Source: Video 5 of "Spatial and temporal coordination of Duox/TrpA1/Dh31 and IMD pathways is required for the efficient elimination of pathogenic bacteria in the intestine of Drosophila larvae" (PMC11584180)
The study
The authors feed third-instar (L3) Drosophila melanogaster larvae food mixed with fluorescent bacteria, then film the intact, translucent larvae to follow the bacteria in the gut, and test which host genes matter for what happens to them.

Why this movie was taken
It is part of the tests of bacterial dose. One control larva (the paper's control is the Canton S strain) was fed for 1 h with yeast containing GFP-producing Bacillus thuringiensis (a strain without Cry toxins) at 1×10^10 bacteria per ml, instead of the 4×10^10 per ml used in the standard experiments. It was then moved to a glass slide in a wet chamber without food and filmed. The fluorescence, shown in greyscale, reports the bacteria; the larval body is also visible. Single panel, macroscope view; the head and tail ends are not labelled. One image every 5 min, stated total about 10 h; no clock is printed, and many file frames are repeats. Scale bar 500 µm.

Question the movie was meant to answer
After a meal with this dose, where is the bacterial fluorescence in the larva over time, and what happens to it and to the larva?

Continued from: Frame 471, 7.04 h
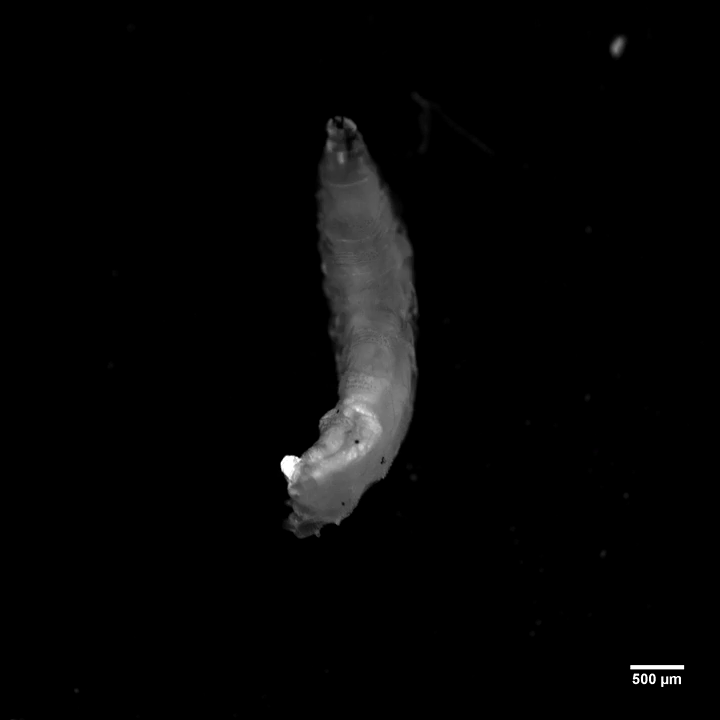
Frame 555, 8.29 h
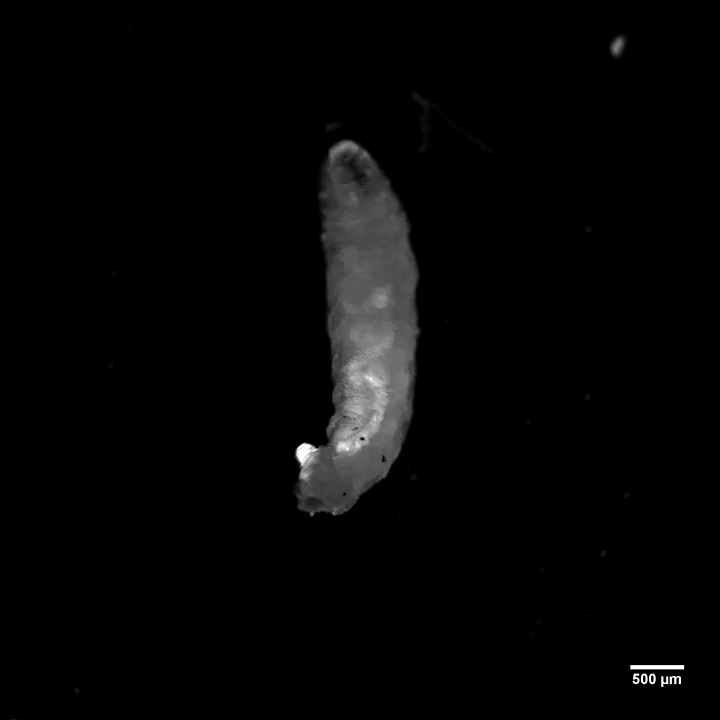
The larva keeps its residual gut contents in place, merely shifting the loops back and forth, about six hours after the main expulsion. The pale middle-trunk patches that had nearly vanished at 7.04 h are back by 7.25 h, so their loss was most likely a change in depth or posture, not visceral muscle carrying contents backward.

The posterior hairpin supports this: it pulls forward by 7.25 h, reaches toward the anus again at 7.87 h, and draws forward by 8.08 h, in step with the tail. Such reversible sliding points to body-wall pressure and gut-muscle contraction without net transit. The head also withdraws and reaches out repeatedly, and by 8.29 h both ends have drawn in by roughly 200 µm, so the animal is alive and still moving.

The patch beside the anus brightens again with tail contraction, as folded tissue would. The GFP-bright drop stays attached but keeps shrinking, to about 145 µm. The coil remains the brightest gut region, well below the drop, so rapid regrowth is unlikely, though it may hold bacteria. The dark points on the rear trunk have turned almost black and keep their arrangement as the body moves. In other work larval wounds blacken over hours as scabs melanise (PMC479041), so small melanised wounds are possible.

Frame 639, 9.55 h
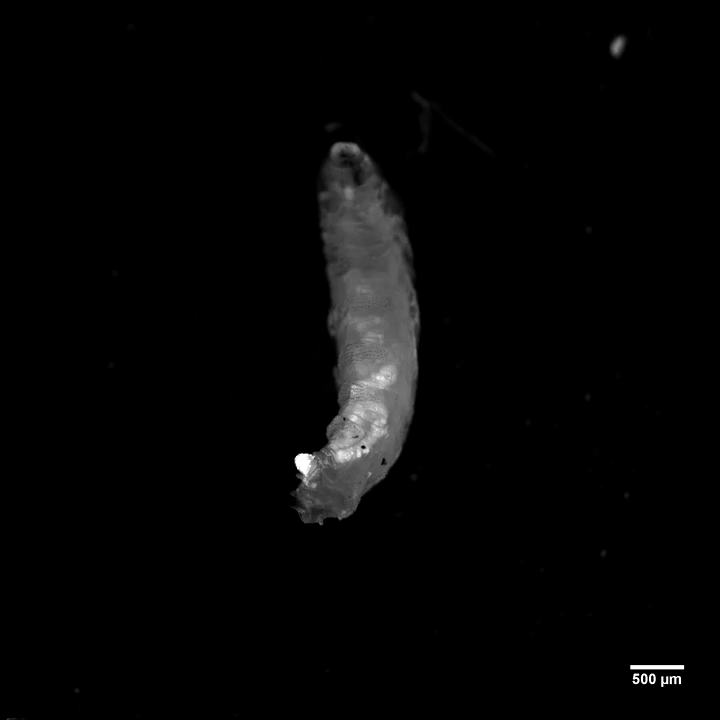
The larva is still alive about seven hours after the main expulsion, with its body-wall and gut muscles working, and it keeps the remaining gut contents in place. The head draws in at 8.50 h, reaches out with its mouth hooks by 8.92 h and again at 9.34 h, then partly withdraws. The tail draws in at 8.71 and 9.34 h and stretches between.

The posterior coil follows the tail: it opens into a broad hook when the tail stretches and bunches when it draws in. The middle-trunk patches also come and go, so body-wall pressure and changing depth explain their flicker better than transit or regrowth. The coil itself stands out from the anterior body about a third more than in the first two hours, so a residue, now mostly in the rear midgut, persists or is being concentrated there. The attached GFP-bright drop is still brighter, at about 140-165 µm.

From 8.92 h one flank looks notched, and by 9.55 h fine creases cross the tail cuticle. The trunk has narrowed from about 0.96 to 0.81 mm and the body outline has lost about a fifth of its area since the first hour. Contraction alone should widen a shortening larva, so water loss after hours without food is probable; it is not evidence of bacterial harm.

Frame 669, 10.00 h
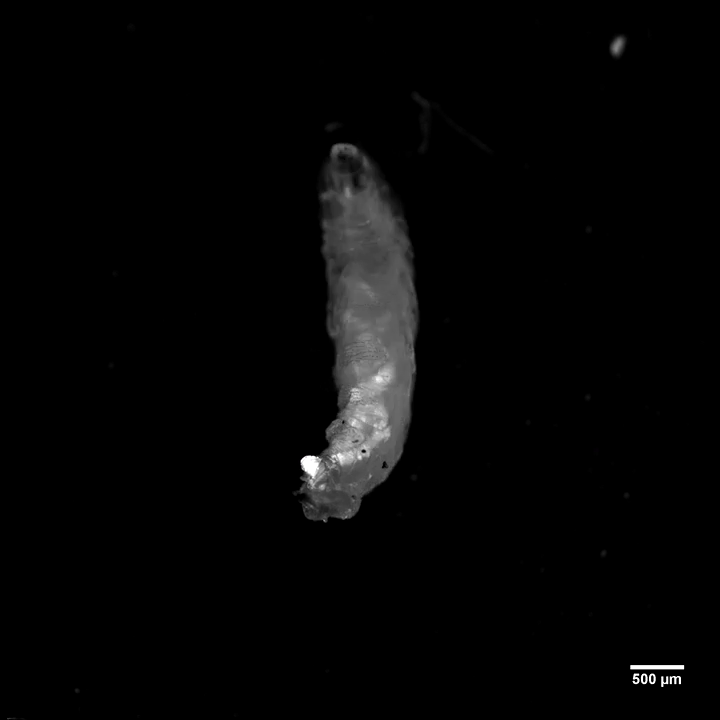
The larva ends the ten hours alive, though it moves about half as much over this last half hour as before. The head shifts by less than 100 µm until a slight tilt and middle-trunk twist at 10.00 h, while the tail draws in by only about 50 µm. The tail tip becomes rounder, but the skin around the anus stays finely creased and the trunk stays narrow. Local contraction may explain the rounding, whereas the lasting shrinkage still points to water loss.

With the body outline nearly still, the pale middle-trunk patches change shape at 9.63-9.78 h, fade by 9.93 h, then give way to faint oblique streaks during the twist. The changes before the twist point more to visceral-muscle contraction than to posture, so the gut is probably still churning its residue. The posterior coil stays in place as the brightest gut region and passes nothing visible.

The GFP-bright drop remains attached, partly behind folds. Expulsion thus explains part of the lost trunk signal, but some has shifted to the rear midgut or dimmed in place, and the movie cannot show whether the remaining gut glow includes living bacteria.

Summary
The larval gut carries food by visceral-muscle contraction, with body-wall movement probably also squeezing and shifting its coils. At 0 h, GFP from the swallowed bacteria is brightest in middle-trunk patches, which soon resolve into two loops, probably midgut. These loops keep most of the visible load until about 2.2 h. Yet a tail spot, faint from about 0.24 h, brightens steadily, so a little material probably reaches the anus early.

The spot bulges out at 2.31 h and becomes a drop about 200 µm across by 2.69 h and 235 µm by 3.4 h. Meanwhile the brightest trunk signal passes into the loop just ahead of the posterior coil, then fades over hours. No second bolus follows. From about 4 h the drop shrinks, to about 145 µm by 8.29 h. Middle-trunk patches flicker reversibly with posture, but the coil slowly gains contrast over the body. The larva is still moving at 10.00 h, but less, and its outline is over a fifth smaller, probably through water loss. Partial retention was therefore followed by expulsion, with a residue left mostly in the rear gut.

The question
The movie answers partly. After this dose, bacterial fluorescence sits mainly in the middle trunk (0.00 and 1.41 h) until about 2.2 h. A bright mass then leaves at the tail (2.31-3.4 h) and stays attached (3.83, 5.78 and 10.00 h), while the trunk signal above body glow falls by about a fifth by 2.7 h and by about two thirds by 6 h. The posterior coil's brightness relative to the anterior body rises from about 1.7 to 2.4 times. The larva survives the recording.

Expulsion is clear, although no bolus was caught crossing the coil. The fate of the remainder is less clear: transfer from the trunk, concentration by water loss, changed depth or bacterial growth could each brighten the coil. Complete clearance, killing and absence of growth are not shown. In the paper's standard-dose control (Video 2), one compact segment in the front half stays bright for about 6 h and then dims. Here the signal spreads over more loops and reaches the anus sooner, which suggests weaker anterior holding at low dose, but one larva of each cannot establish a dose effect.

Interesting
1. Most of the load lingers for about two hours, although material is already collecting at the anus. In other work, fed larvae defecate about every 38 s (PMC4244571), and a valve-like junction with DH31 cells lies between anterior and acidic midgut (PMC2933646). A partly closed valve, or weak peristalsis without food, could hold the load here. I am confident of the timing, not the mechanism. Imaging gut-muscle calcium alongside the bacteria, with inert fluorescent beads as a control meal, would test it.

2. The expelled drop stays attached for over seven hours and its visible area more than halves. Peritrophic matrix or mucus might bind it, the lack of locomotion may keep it there, and drying or covering skin may shrink it. Attachment is certain, its cause a guess. Chitin staining, plus plating or viability dye on recovered drops, would test packaging and survival.

3. Small dark points on the rear trunk are faint at about 1.1 h, distinct by 1.8 h and almost black by 7 h. Larval wounds melanise over hours (PMC479041), so progressive darkening favours melanised small wounds over debris, though only moderately. Bright-field inspection after washing, and comparison with larvae fed no bacteria and prophenoloxidase mutants, would distinguish these.

